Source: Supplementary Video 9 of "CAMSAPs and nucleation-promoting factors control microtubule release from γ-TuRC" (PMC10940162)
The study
The authors rebuild microtubule nucleation from purified proteins on glass, without cells. γ-tubulin ring complexes, complete or partial, are purified from human HEK293T cells through GFP-tagged GCP3 and held on the coverslip by anti-GFP nanobody. They nucleate microtubules from porcine brain tubulin. The authors test how CAMSAP proteins, which recognise microtubule minus ends, interact with these microtubules.

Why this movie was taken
It gives one example each for two CAMSAP family members. Two clips appear to play one after the other: first 40 nM mCherry-CAMSAP2, then 5 nM SNAP-AF647-CAMSAP1. Yellow is GCP3-GFP (the γ-tubulin complex), cyan is tubulin (25 µM, about 2% labelled), magenta is the CAMSAP. The buffer contains 80 mM KCl. TIRF microscopy at 30 °C; frames every 3 s (CAMSAP2) or 20 s (CAMSAP1), 10 min per clip, with a printed clock that should restart for the second clip. Scale bar 2 µm. White arrows and text labels were added by the authors.

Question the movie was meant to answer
Does the CAMSAP signal appear on the microtubule, where and when, and what do the microtubule end and the γ-tubulin complex do over the 10 min?

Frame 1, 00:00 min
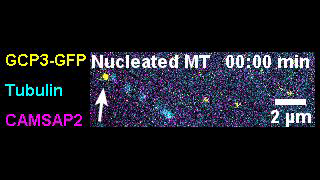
The γ-tubulin ring complex is a cone of γ-tubulins held by GCP proteins, and it templates a new microtubule by binding the first αβ-tubulin dimers. The complex normally stays on the minus end as a cap while the plus end grows away and switches between growth and shrinkage. Here GCP3-GFP tethers each complex to the glass, so the bright GCP3 spot at the arrow should mark the minus end. CAMSAP2 recognises exposed minus-end lattice, where protofilaments splay slightly, and in other work it decorates and stabilises free minus ends as they grow. A full cap should hide that site, so CAMSAP2 arriving at the complex would suggest that the cap is incomplete, loosened or released.

At clock zero this complex appears to have already nucleated: a broken row of tubulin speckles leads away from it for roughly 4–5 µm, patchy because only about 2% of the tubulin is labelled. The microtubule therefore probably began growing before the clip starts, though the dim signal leaves its path and plus end uncertain. Fainter GCP3 spots elsewhere carry no clear microtubule and may be inactive or partial complexes. CAMSAP2 shows no enrichment above its scattered background at the GCP3 spot or along the lattice, consistent with a minus end that is still capped.

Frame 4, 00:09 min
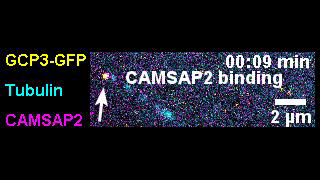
CAMSAP2 has now reached the capped minus end. For the first 6 s the GCP3 spot carried no CAMSAP2 above background; at 9 s CAMSAP2 signal overlaps it, mainly on the side facing the microtubule, as the authors' label also indicates. One frame cannot yet show whether the binding will last.

GCP3 stays in place with tubulin still adjoining it, so CAMSAP2 arrived without visible release of the microtubule. The γ-tubulin complex and CAMSAP2 therefore seem to share this end, at least briefly. Probably some minus-end protofilaments are exposed at their junction, because the ring is incomplete, poorly matched to the 13-protofilament lattice, or partly loosened. Direct binding to the γ-tubulin complex is possible, but the fainter GCP3 spots without microtubules gain no clear CAMSAP2, which weakly favours recognition of the microtubule end. The rest of the lattice shows no clear CAMSAP2 or length change.

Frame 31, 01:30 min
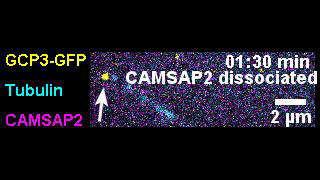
CAMSAP2 has let go of the minus end while the γ-tubulin complex still holds the microtubule. CAMSAP2 stayed with the GCP3 spot for a little over a minute, through at least 01:18, but by 01:30 only GCP3 remains, as the authors' label indicates. This supports a binding event rather than a chance overlap, although bleaching of a few mCherry molecules could also end the signal.

Throughout, the microtubule kept its path and its speckled segment stayed at about the same distance from GCP3, so there is no sign that CAMSAP2 pushed the complex away. CAMSAP2 also never extended into a stretch along the lattice, which in other work marks a free, growing minus end. Probably only a small part of the minus end was accessible, enough for a few molecules but not for elongation. The site may then have closed, or CAMSAP2 may simply have unbound; the frames cannot distinguish these.

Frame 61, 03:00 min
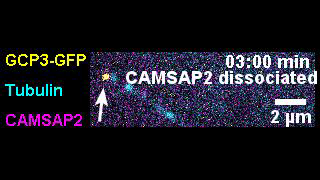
The γ-tubulin complex keeps the minus end anchored and static for the 90 s after CAMSAP2 left. The tubulin speckles, which act as fixed marks in the lattice, stay at the same distances from GCP3, to within about 0.1 µm. In companion examples from the same study, a released minus end grows past its GCP3 spot on the side away from the lattice, carrying CAMSAP with it. Neither tubulin nor CAMSAP2 appears on that side here, so the end shows no detectable growth, and CAMSAP2's visit did not commit the complex to release. No stretch of CAMSAP2 forms along the lattice either.

The GCP3 spot carries some CAMSAP2 signal again at 03:00, which could mean CAMSAP2 is beginning to rebind, but one noisy frame cannot settle this. If it returns, the minus-end site probably remained accessible or reopened. The tubulin speckle about 1.7 µm from GCP3 brightens abruptly at 02:33 without moving, probably because labelled tubulin stuck there or the lattice settled closer to the glass, rather than through growth.

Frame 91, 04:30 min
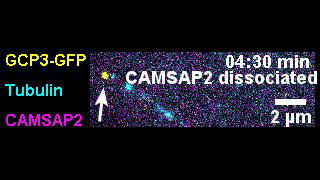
The minus end stays capped and static, and CAMSAP2 did not make a lasting return. The signal at 03:00 was at most a brief contact: from 03:03 through 04:30, GCP3 shows no CAMSAP2 above background. With CAMSAP2 still in solution at 40 nM, about three minutes without stable rebinding suggests that the exposed site has closed or is only rarely accessible, probably because the γ-tubulin complex has re-seated on the protofilaments. Chance could also explain a gap of this length.

The lattice speckles keep their distances from GCP3, and no lattice emerges on its far side. In other work, free minus ends grew at about 0.4 µm/min, whereas ends anchored by the γ-tubulin complex did not grow (PMC7280788); 90 s at that rate would add about 0.6 µm, so this end is probably still blocked. The speckle nearest 1.7 µm stays bright and in place, which fits labelled tubulin in or on the lattice rather than growth. Faint tubulin reaches the edge of the field, about 6 µm from GCP3, so my earlier 4–5 µm was a minimum and the plus end probably lies outside view.

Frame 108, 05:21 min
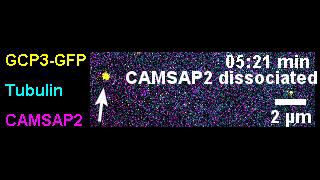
The microtubule has depolymerised back to its γ-tubulin complex, which stays on the glass. At 05:03 the lattice still ran from GCP3 to the field edge, about 6 µm away. Its visible end then lay about 4 µm from GCP3 at 05:06, about 2 µm at 05:09 and within 0.5 µm at 05:12; at 05:21 GCP3 stands alone. Loss that starts far away and reaches the complex last is what plus-end catastrophe predicts: the plus end, out of view, probably lost its stabilising GTP cap and the lattice peeled back toward the minus end. About 2 µm per 3 s frame is roughly 40 µm/min, fast for brain tubulin.

A microtubule released whole from the complex would have vanished or drifted all together, so release does not explain this loss. A stub under about 0.5 µm could still sit on the complex unseen.

CAMSAP2 signal overlaps GCP3 at 05:03–05:06 and is gone by 05:09. This brief contact weakens my suggestion that the site had closed, but it did not leave the end free. CAMSAP2's absence from bare GCP3 afterwards fits recognition of the microtubule end rather than the complex itself.

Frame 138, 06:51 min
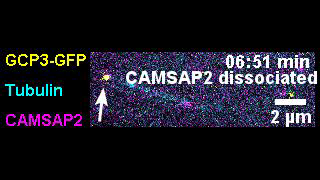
The same γ-tubulin complex now supports a second microtubule. Tubulin reappears beside GCP3 by about 05:33, and the lattice front passes 1.9 µm at 05:39, 3.8 µm at 06:06, 5.4 µm at 06:27 and 6.4 µm at 06:48. This steady advance of roughly 4–5 µm/min is normal here: in a companion example with the same tubulin, a freshly nucleated microtubule grew at about 6 µm/min. The front leaves stationary speckles on a shallower path than before, so this is plus-end growth from the anchored complex rather than the old lattice returning. Traced back, growth restarted within seconds of the old lattice's loss. The complex therefore either renucleated at once or kept a stub too short to see.

CAMSAP2 returns to GCP3 from 06:15 to about 06:39, strongest at 06:30 but weaker and patchier than the first visit, then fades. The new minus end therefore probably also leaves some protofilaments exposed, and again GCP3 stays put with no growth on its far side. The CAMSAP2 spot on the lattice over 5 µm away at 06:51 was probably on the glass already: weak signal sat there before the new lattice arrived.

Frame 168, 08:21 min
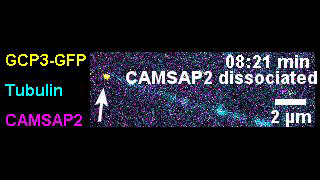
The γ-tubulin complex holds the new microtubule while its plus end keeps growing. The front reaches about 7.7 µm from GCP3 at 07:03, 8.9 µm at 07:18 and the field edge, over 10 µm away, by 07:33. This continues the earlier advance at about the same 4–5 µm/min, while the lattice already laid down stays still. Uninterrupted outward growth supports my reading that this is a new microtubule, from renucleation or a short stub.

A bright tubulin patch appears near the front at about 07:03 and stays about 7.8 µm from GCP3 through 08:21. No lattice or CAMSAP2 emerges on the far side of GCP3, so the minus end is still capped and static.

CAMSAP2 is absent from GCP3 for most of this interval. A clear but brief signal at 08:06, on the side of GCP3 facing the lattice, is gone by 08:21; it is probably another short contact with the minus end. The CAMSAP2 spot about 5.4 µm out never spreads into a stretch. GCP3 dims somewhat from about 07:45, probably through GFP bleaching rather than loss of the complex.

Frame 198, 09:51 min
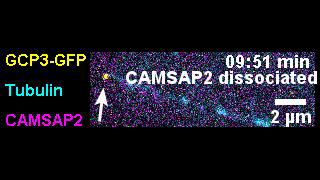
The γ-tubulin complex keeps the minus end capped and static as the CAMSAP2 clip nears its end. The two brightest tubulin patches, about 7.8 and 10.5 µm from GCP3, hold their places for the full 90 s. In companion examples, a released and growing minus end extends as CAMSAP-coated lattice on the far side of GCP3; none appears here, and any growth is below roughly 0.2 µm/min. The lattice also keeps its path, with no sign of another loss; its plus end is out of view, so its dynamics cannot be read.

CAMSAP2 makes no clear return to GCP3 and forms no stretch on the lattice. GCP3 dims around 09:21–09:36 and partly recovers without evident CAMSAP2, which fits bleaching and fluctuation of the GFP signal. Overall, CAMSAP2's visits, a little over a minute on the first microtubule and about half a minute on the second, neither displaced this complex nor started minus-end elongation, probably because the cap left too little of the end exposed.

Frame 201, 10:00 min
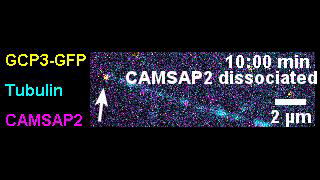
The γ-tubulin complex still holds a static, capped minus end as the CAMSAP2 clip closes. Over these last 9 s GCP3 stays put, and the tubulin patches about 5.4, 7.8 and 10.5 µm away keep their places. So short an interval could not reveal slow minus-end growth, so the limit from the previous 90 s still stands.

GCP3 looks paler at 10:00, with a few CAMSAP2-like pixels, but this is within the noise and I do not count it as rebinding. CAMSAP2 signal also overlaps the 5.4 µm patch. It sits at the same place as the spot at 06:51, where weak CAMSAP2 was already present before the second microtubule grew across, so it is probably CAMSAP2 stuck to the glass under the lattice rather than a lattice defect. It forms no stretch.

In this example, CAMSAP2 therefore visited complex-bound minus ends of two successive microtubules without lasting capture or visible release.

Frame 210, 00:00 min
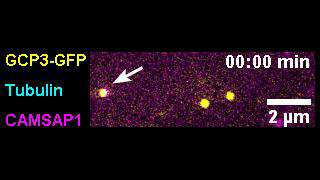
A different set of γ-tubulin complexes now starts the clock again, with CAMSAP1 at 5 nM in place of CAMSAP2. Three GCP3 spots sit on the glass and none carries a visible microtubule, but the tubulin channel is completely dark in this frame, without even the haze of free tubulin. The absence of a microtubule therefore says nothing about whether one has already been nucleated.

The complex at the arrow differs from the other two, about 4.6 and 5.8 µm away. Its GCP3 spot is paler at the centre with a faint CAMSAP1-like fringe, whereas theirs show GCP3 almost alone. CAMSAP1 may therefore already be there, probably on the minus end of a microtubule that cannot yet be seen; direct binding to the complex or chance overlap in one frame is also possible.

In other work, CAMSAP1 tracks growing free minus ends without leaving the stable lattice stretch that CAMSAP2 does (PMC9998277). If this end is released and grows, CAMSAP1 should move away from GCP3 as a compact spot.

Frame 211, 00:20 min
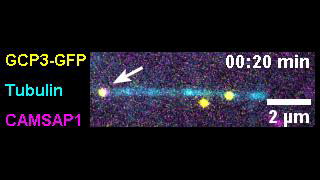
The γ-tubulin complex at the arrow holds a microtubule at least 7.4 µm long, with CAMSAP1 at their junction. Tubulin runs from this GCP3 spot past the other two complexes. Growing that far in 20 s would need over 20 µm/min, several times the 4–6 µm/min seen for plus ends in this assay. The lattice was therefore almost certainly present already at 00:00, and it shows now because the tubulin channel carries signal: tubulin background also rises across the whole field. This clip did not catch nucleation.

CAMSAP1 now overlaps GCP3 in both frames, with a fringe facing the lattice, while the other two complexes lack it, although the microtubule passes close to or over the farther one. That favours recognition of an exposed part of the minus end over binding to the complex alone. CAMSAP1 has not separated from GCP3, and no lattice extends on its far side, so there is no visible release or minus-end growth yet. The tubulin patches now provide marks for following the lattice.

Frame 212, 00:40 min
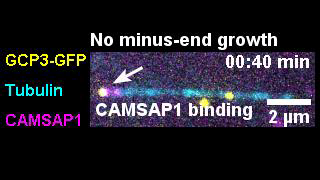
CAMSAP1 has loaded more strongly at the minus end without starting growth there, as the authors' labels also state. Its signal still overlaps GCP3 and now includes a second, fainter spot about 0.6 µm along the microtubule. The tubulin patches about 2.2 and 3.9 µm from GCP3 stay in place, so new minus-end lattice did not carry that spot outward, and the complex shows no release. Extra molecules probably bound beside the junction or diffused a short way along the lattice; in one frame, a chance contact is also possible. A spot on the lattice side of GCP3 is not the sign of release: in a companion example, a released end with CAMSAP1 lies past GCP3 on the opposite side, where nothing appears here.

Visible tubulin at the far end advances from about 7.5 to 8.5 µm. That is roughly 3 µm/min, consistent with plus-end growth in this tubulin, though sparse labelling makes the tip uncertain.

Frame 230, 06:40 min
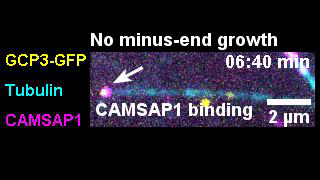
CAMSAP1 remains at the minus end for these six minutes, but the γ-tubulin complex does not release its microtubule. CAMSAP1 overlaps GCP3 in every frame and roughly doubles around 04:00, then holds that level to 06:40, probably because more molecules load onto the same end. Whether the same molecules stay or exchange is unresolved.

The tubulin patch about 3.9 µm from GCP3 holds its distance, and no CAMSAP1-capped lattice emerges on the far side of GCP3. This limits minus-end growth to roughly 0.05 µm/min, far below the 0.4 µm/min or so of free ends in other work (PMC7280788). An exposed site at the junction therefore seems enough to hold CAMSAP1, but not to let tubulin add. A fainter spot 0.6–0.8 µm along recurs at 01:20–01:40 and is gone by 02:00, and CAMSAP1 near 4.5 µm at 03:40–04:00 does not persist, favouring transient lattice contacts.

At 06:40 a second, brighter microtubule or bundle carrying CAMSAP1 has entered the field, probably from solution; its polarity and origin are unclear.

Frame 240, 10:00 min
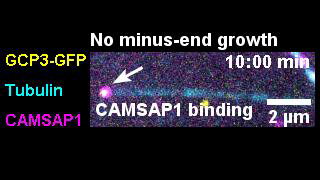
CAMSAP1 stays at the capped minus end to the close of the clip, and the γ-tubulin complex never visibly releases its microtubule. CAMSAP1 overlaps the anchored GCP3 spot in every frame. At 07:20 it broadens toward the lattice; at 07:40 a separate spot lies about 1.2 µm away while the junction signal falls to about half. The spot persists at 08:00 and is gone by 08:20. Part of the CAMSAP1 cluster probably slid off along the lattice, though others may have landed independently; the junction has reloaded by 10:00. Minus-end growth is unlikely, because the tubulin patch about 4 µm from GCP3 holds its place and nothing extends on the far side of GCP3. Over more than nine minutes, this lowers the growth limit to roughly 0.03 µm/min.

The farther GCP3 spot fades and returns, so its absence at 10:00 is not evidence of lost complex. The second microtubule shifts near the edge, still carrying CAMSAP1, but its ends cannot be assigned.

CAMSAP1 thus stays throughout where CAMSAP2 came and went, but neither visibly displaced its complex or started minus-end growth. With one example, concentration and dye for each, that difference cannot be generalised. Probably both recognise a partly exposed end whose cap still blocks tubulin addition.

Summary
The γ-tubulin complex nucleates a microtubule, then caps its minus end and ties it to the glass. CAMSAPs recognise exposed minus-end lattice, so their arrival suggests an incompletely sealed cap. In clip one, CAMSAP2 reached the GCP3 spot at 00:09, stayed to about 01:20 and was gone by 01:30. Between 05:03 and 05:12 the microtubule shrank from its far end back to the complex at roughly 40 µm/min, as in plus-end catastrophe. From about 05:33 the same anchored complex supported a second microtubule, which grew outward at 4–5 µm/min and passed 10 µm by 07:33. CAMSAP2 returned to GCP3 from 06:15 to about 06:39, with briefer contacts at 03:00, 05:03 and 08:06. In clip two, CAMSAP1 overlapped GCP3 from 00:00, roughly doubled around 04:00 and remained at 10:00. In both clips the tubulin patches stayed still and no lattice emerged on the far side of GCP3, so no minus end detectably grew. Probably each complex left enough of the end exposed for CAMSAP binding but still blocked tubulin addition.

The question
The movie answers this clearly for these two examples. Both CAMSAPs appear at the GCP3–microtubule junction: CAMSAP2 for just over a minute (00:09 to about 01:20) and again for about half a minute on the regrown microtubule, CAMSAP1 in every frame from 00:00 to 10:00. GCP3 remains in place, with no CAMSAP-coated end growing past it, which is what released ends do in the companion examples from the same study. The patch about 3.9 µm from GCP3 at 00:20 is still about 4 µm away at 10:00 in the CAMSAP1 clip, which limits minus-end growth to about 0.03 µm/min. CAMSAP2's microtubule is lost around 05:12, but from the far end inward, so this is not release. The movie does not show how CAMSAP fits beside the complex, how common this outcome is, or whether the two proteins truly differ.

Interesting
1. After the catastrophe, growth restarted from the same complex almost at once: the advancing front traces back to GCP3 within seconds of 05:12, on a shallower path with a new speckle pattern. One complex therefore supports repeated growth. High confidence for regrowth, low for whether it renucleated or elongated a hidden stub. Label-free imaging or denser labelling would test this.

2. CAMSAP1 at 5 nM stays while CAMSAP2 at 40 nM comes and goes, including on the second microtubule. CAMSAP1 may bind more tightly, or that cap may be more open. Low confidence, with one complex each. Matched concentrations and dyes, single-molecule dwell times, photobleaching recovery, and complete versus partial complexes would separate these.

3. CAMSAP1 ignores the GCP3 spot lying beside the microtubule, yet at 07:40 a spot appears 1.2 µm along the lattice just as the junction signal halves. It probably needs a minus end for stable binding, and some may slide off along the lattice. Moderate confidence for the first, low to moderate for the second. Tubulin-free controls and faster single-molecule imaging would test both.

